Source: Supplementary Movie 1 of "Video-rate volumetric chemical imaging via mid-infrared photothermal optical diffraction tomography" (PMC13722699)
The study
The authors build a label-free microscope that fires mid-infrared pulses at cells and measures, in 3D, the small refractive-index (RI) change caused by local heating where the light is absorbed. They use it to image the chemistry of cultured COS-7 cells and to follow lipid droplets.

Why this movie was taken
It is a tracking example from a living COS-7 cell given oleic acid (100–200 µM, overnight) to induce lipid droplets. The mid-infrared light is tuned to 2920 cm⁻¹ (CH2 stretching), so lipid-rich structures appear bright. There is no dye. The colormap is the RI change (black/purple low, yellow high, ×10⁻³). The round dot marks the centre of mass of the one analysed droplet; its colour, and the black pointer on the lower bar, give its z position (blue about -200 nm, green +200 nm). The white line by the dot is not explained; it is probably the dot's path. X and Y axes are in µm (field about 4.5 µm wide). 19.2 volumes per second, 70 frames; the printed clock runs from 0.05 to 3.64 s. Whether the image is one z slice or a projection is not stated.

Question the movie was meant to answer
Does the marked droplet change position in x, y and z over these few seconds, and if so how?

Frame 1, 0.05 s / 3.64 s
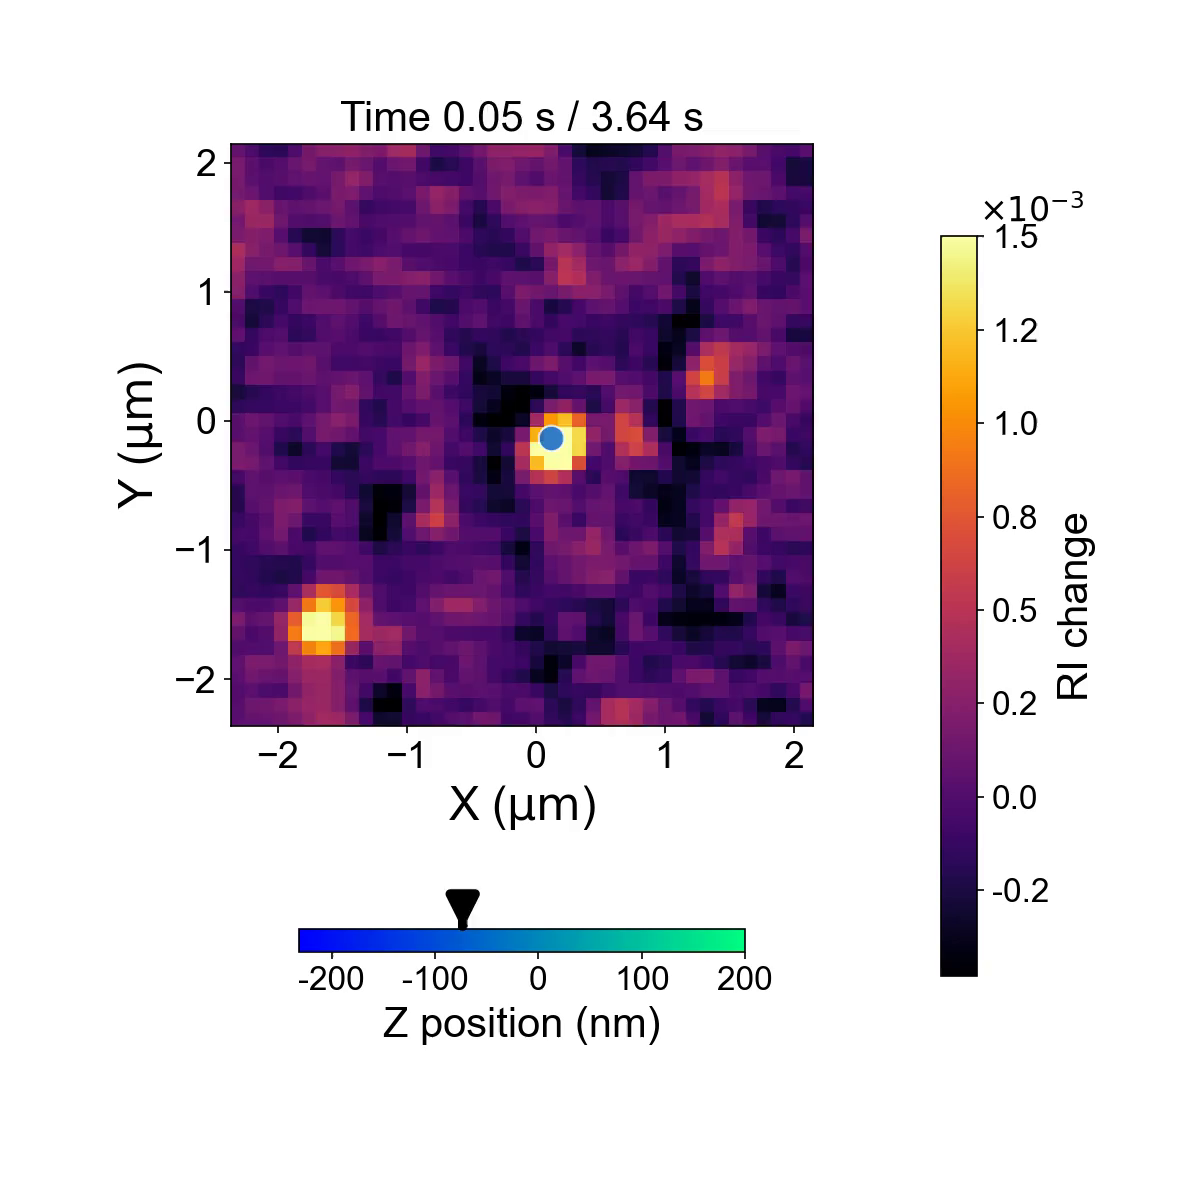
The COS-7 cell is storing the oleic acid it was fed overnight as neutral lipid. In mammalian cells, enzymes in the endoplasmic reticulum (ER) esterify such fatty acids into triacylglycerol, which buds into the cytosol as a droplet wrapped in a phospholipid monolayer and coat proteins. This keeps excess fatty acid from becoming toxic and holds it ready for membrane synthesis or mitochondrial oxidation.

The droplet's acyl chains, dense in CH2 groups, absorb the 2920 cm⁻¹ pulse and warm, so the marked droplet and a second one about 2.3 µm away both reach the top of the RI-change scale. Each looks roughly 0.5 µm across, though blur probably enlarges them. Weaker patches surround them, the strongest about 1.3 µm from the marked droplet on the side away from its neighbour. They could be smaller or out-of-focus droplets, lipid-rich membranes or noise; protein also contributes some CH signal.

The experiment asks how the marked droplet moves within the crowded cytoplasm. Elsewhere, droplets jiggle thermally, are held by ER or mitochondrial contacts, and sometimes run along microtubules with kinesin or dynein, none of which is visible here. Its centre of mass now lies about 70 nm below the z reference, with no appreciable path yet, so one volume gives a starting position but cannot say whether it is tethered, diffusing or being carried.

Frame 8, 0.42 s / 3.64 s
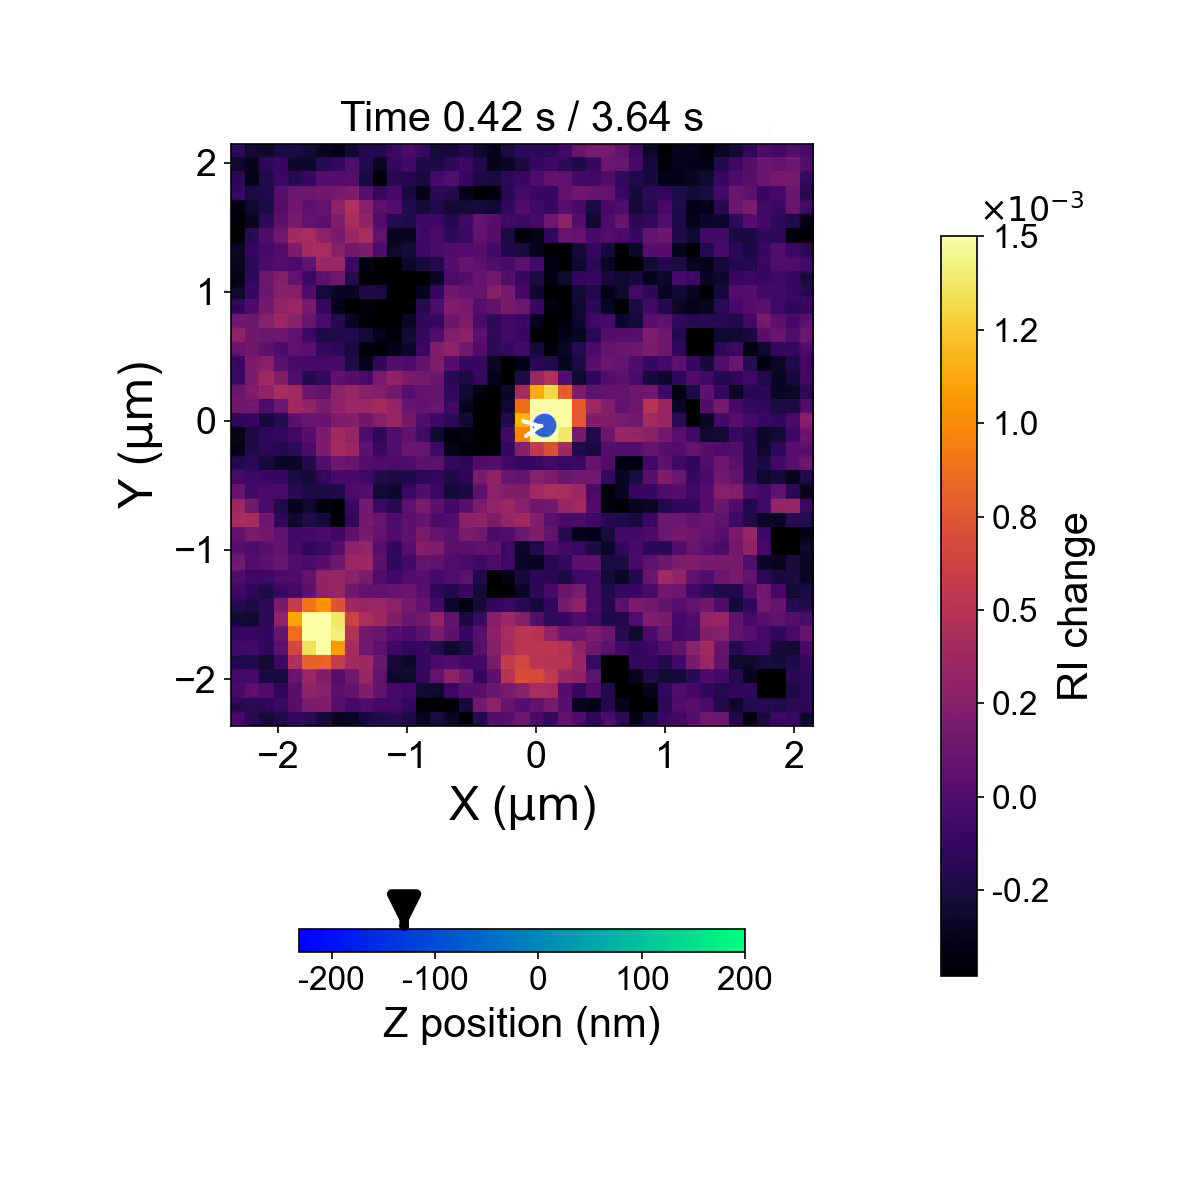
The marked droplet is jostling in the cytoplasm with frequent reversals. Its centre shifts laterally by roughly 0.06-0.17 µm between successive volumes, yet ends only about 0.1 µm from where it began. Along z it swings from about +85 nm to -150 nm and now sits near -130 nm. The jumps are not all that happens: the droplet's CH2-rich footprint creeps by about 0.2 µm along one direction, while the second droplet stays within about half a pixel, so stage drift cannot explain the lateral shift.

The reversals look more like thermal motion, plus random pushes from the active cytoplasm, than a sustained run by kinesin or dynein. A loose tether to the ER or a confining cytoskeletal mesh would also keep the droplet local, and 0.37 s is too short to separate these from free diffusion. The z swings may partly be localisation error, as axial precision is usually poorer.

Both droplets keep their strong CH2 signal, with no visible fusion or lipid loss. Most weak patches come and go, favouring noise or small structures crossing focus over stable droplets, but the far-side patch reappears in the same place at 0.10 and 0.36 s.

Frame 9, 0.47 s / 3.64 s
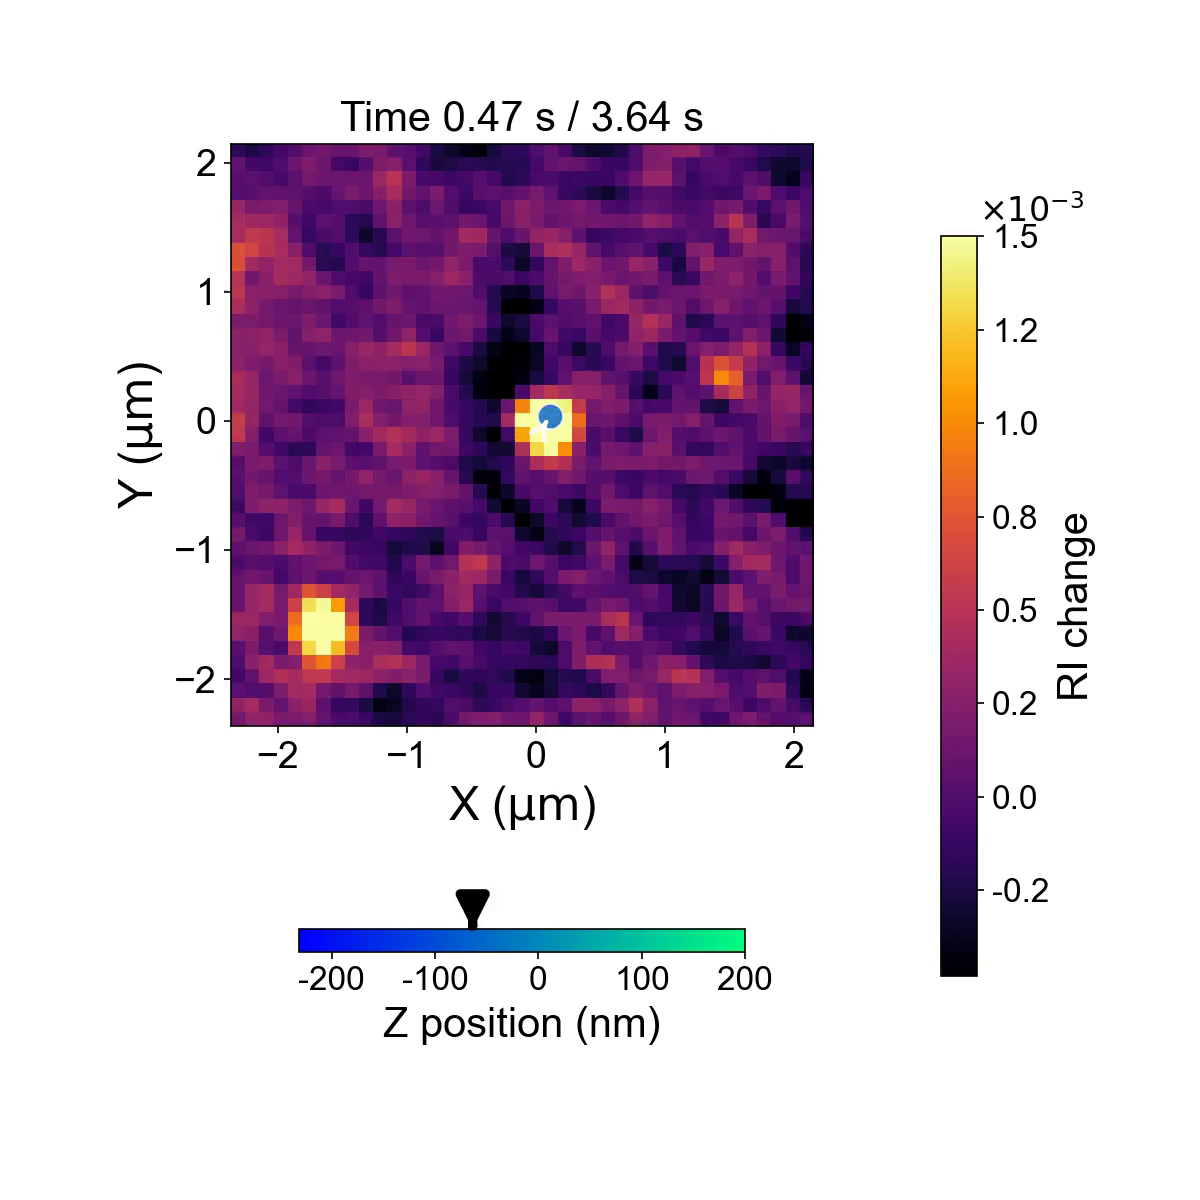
The droplet's tracked centre jostles again, reversing its descent: it rises about 65 nm in z, to roughly -60 nm, and shifts laterally by about 75 nm. Thermal forces in a crowded, viscoelastic cytoplasm could explain this. A sphere about 0.5 µm across in water should move roughly 0.3 µm along each axis in 0.05 s, so the cytoplasm, or a tether, probably restrains it strongly. A motor could cover the distance too, but one step does not establish a run.

Some of the step may be localisation error, since the droplet's CH2-rich footprint shifts slightly the opposite way to its marked centre. The second droplet changes by less than about half a pixel (0.11 µm per pixel), so shared drift contributes little.

Both droplets keep their lipid signal. The small spot on the far side of the marked droplet has reappeared about where it lay in the first volumes. Returning to one place favours a small droplet or lipid-rich membrane crossing focus over noise.

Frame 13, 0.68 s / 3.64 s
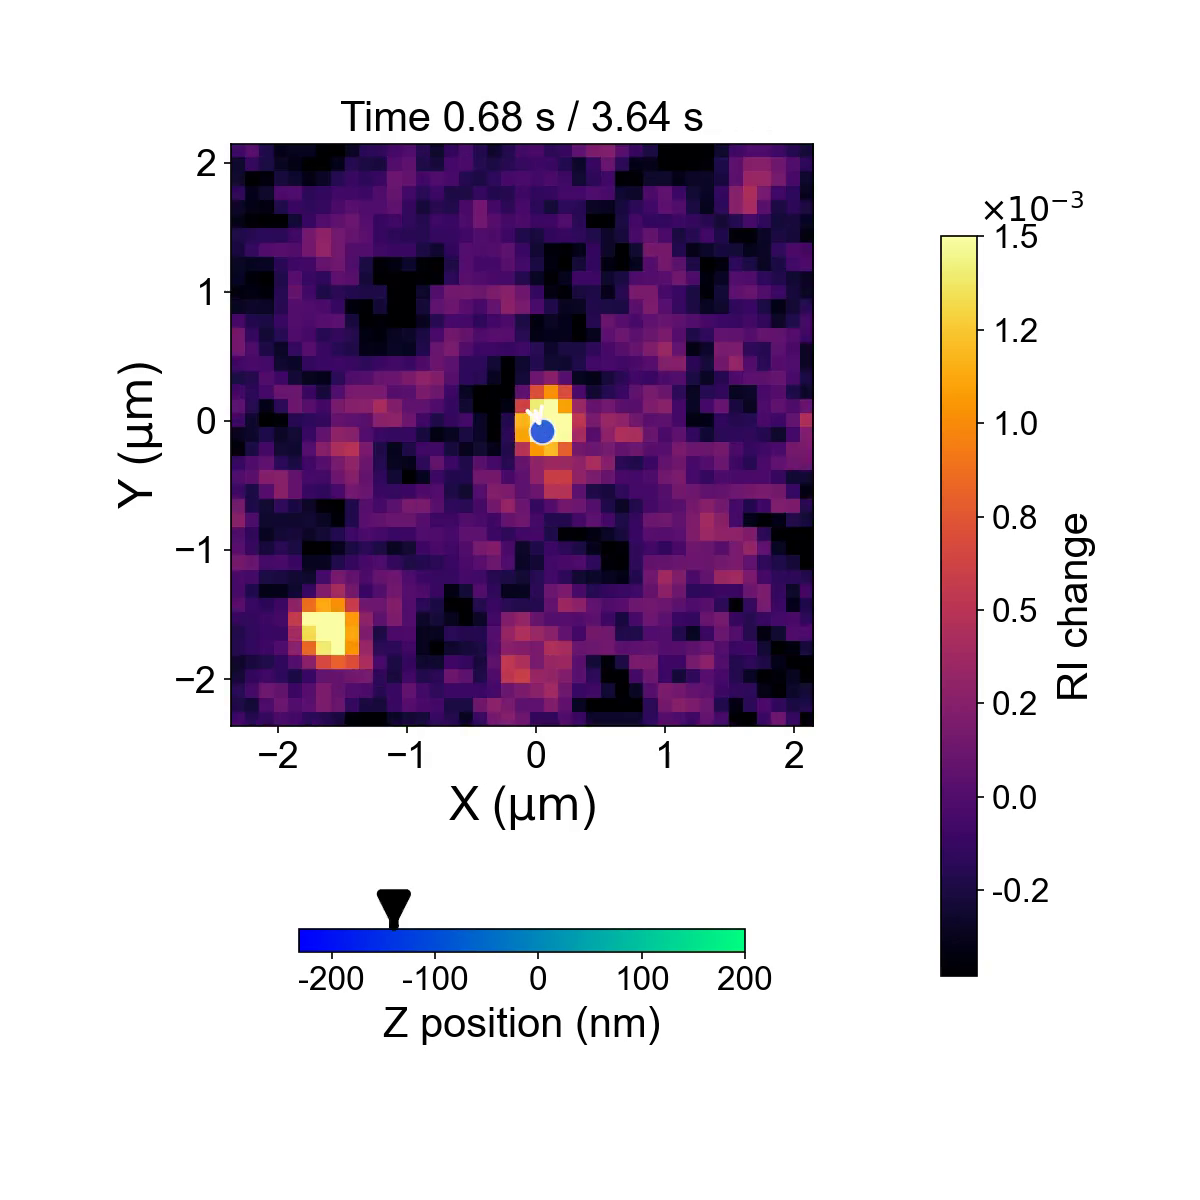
The marked droplet keeps rattling within a small pocket of cytoplasm. Its centre shifts back and forth by roughly 0.1-0.2 µm at every volume, reversing each time, yet ends only about 0.13 µm from where this interval began. Its lipid footprint mostly follows these shifts while the second droplet shows no matching bob, so some of this motion is probably real rather than shared drift.

Steps that cancel fit a droplet rebounding in an elastic cytoskeletal mesh or on a loose tether, though localisation error also produces alternating steps. The earlier case for restraint leaned too much on one step; failure of the steps to add up is better evidence.

In z the droplet rises from about -60 to +45 nm over three volumes, then drops to -140 nm in one. That would be about 3.5 µm/s, fast for typical kinesin or dynein, and the last volume is noisier, so its size is doubtful. The small far spot is still in place at 0.52 s and then fades, as a small structure leaving focus would; its repeated returns to one place argue against pure noise.

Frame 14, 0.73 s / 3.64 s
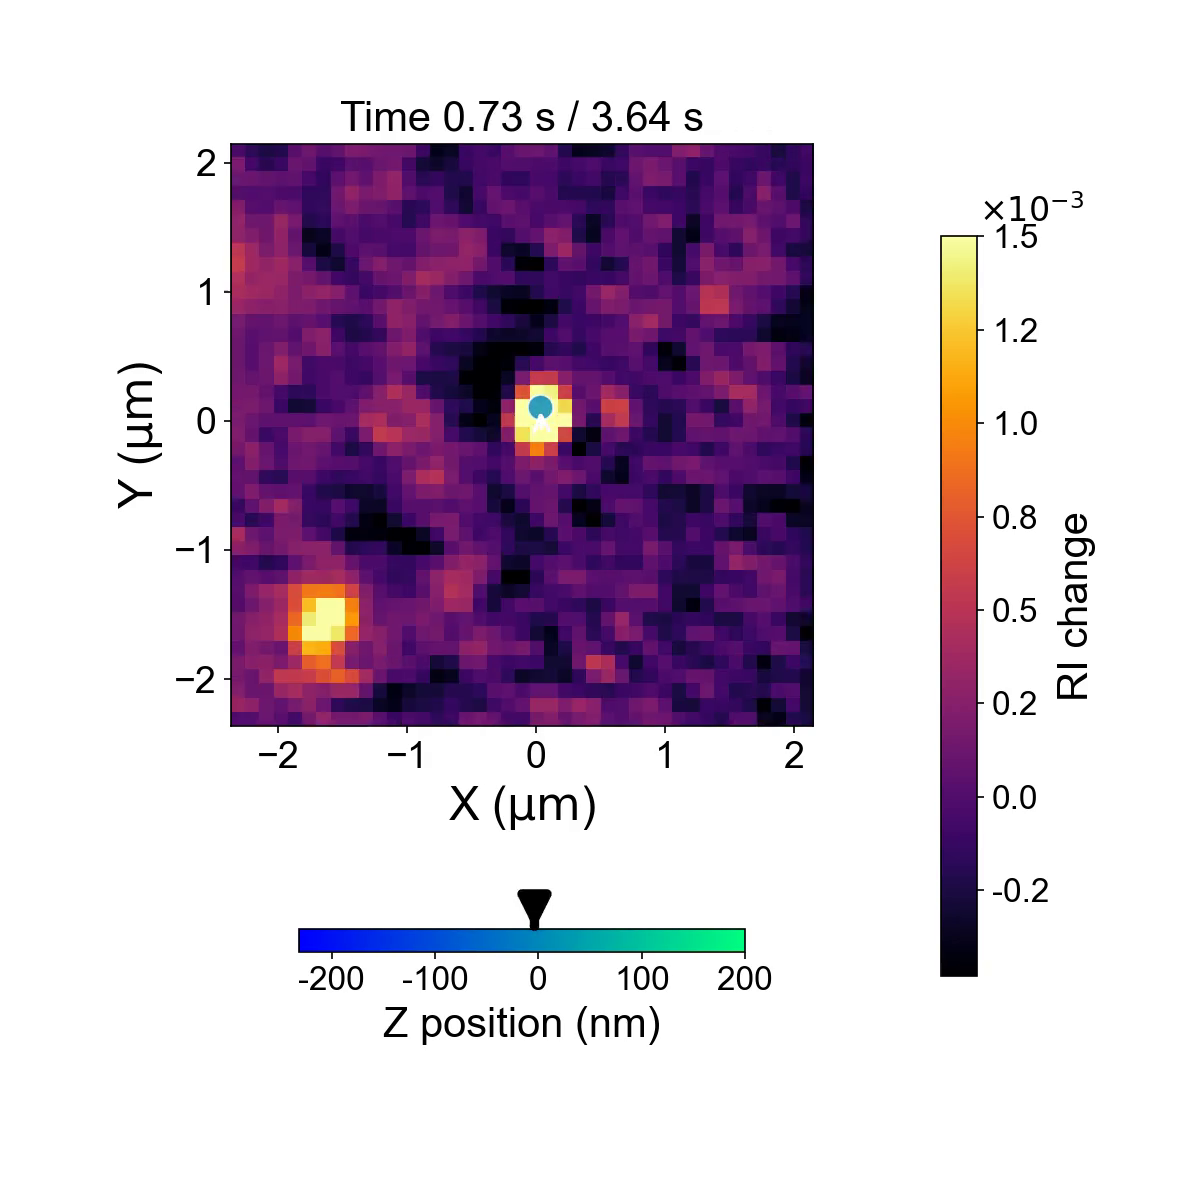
The droplet reverses again. Its tracked centre moves back laterally by about 0.19 µm, to roughly 0.1 µm from the origin, and rises from about -140 nm to the z reference. This immediate return suggests that the last plunge was a brief excursion or a localisation error, not the start of transport. Taken literally, the combined step is about 4.5 µm/s, faster than typical kinesin or dynein.

The droplet's lipid footprint shifts much less than its centre, by about 0.07 µm, so the true step is probably smaller. The second droplet's CH2 signal shifts by a similar small amount the same way, so in this one step shared drift could account for much of the footprint's movement, though the second droplet's shift is close to its usual jitter.

Recoil from a tether or an elastic cytoskeletal cage remains plausible, but such regular alternation could also come from localisation error. The droplet keeps its strong lipid signal, with no visible fusion or loss.

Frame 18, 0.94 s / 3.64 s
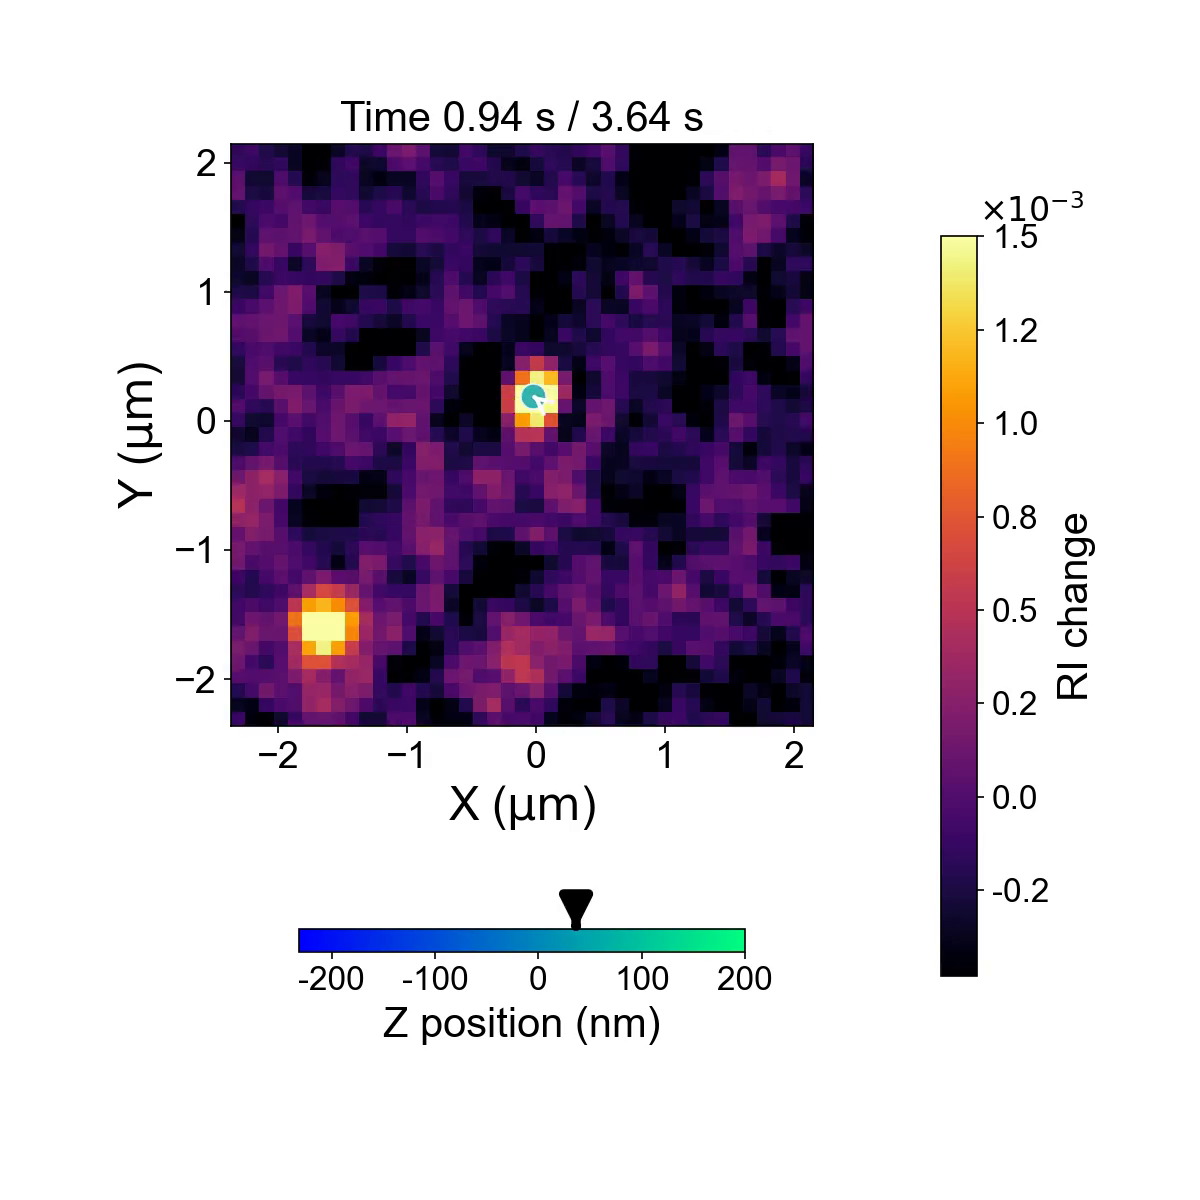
The droplet moves more smoothly over this interval. Instead of the 0.1-0.2 µm reversals seen earlier, its centre takes lateral steps of only about 0.03-0.05 µm. These largely add up in one direction, while it wavers sideways, leaving it about 0.09 µm farther along and roughly 0.19 µm from the origin. Its CH2-rich footprint shifts the same way by about a pixel, and the second droplet does not follow, so real movement relative to its neighbour is likelier than shared drift.

The net speed, about 0.4 µm/s, is within the range of motor transport, but four small steps could equally be thermal diffusion or a slow yielding of the surrounding cytoskeleton or tether. In z the droplet only wavers, between about 0 and +60 nm, and ends near +35 nm. This quieter spell weakens the earlier suggestion of regular vibration.

The droplet looks smaller in the last volume, but the whole background also dims, so this is not evidence of lipid loss.

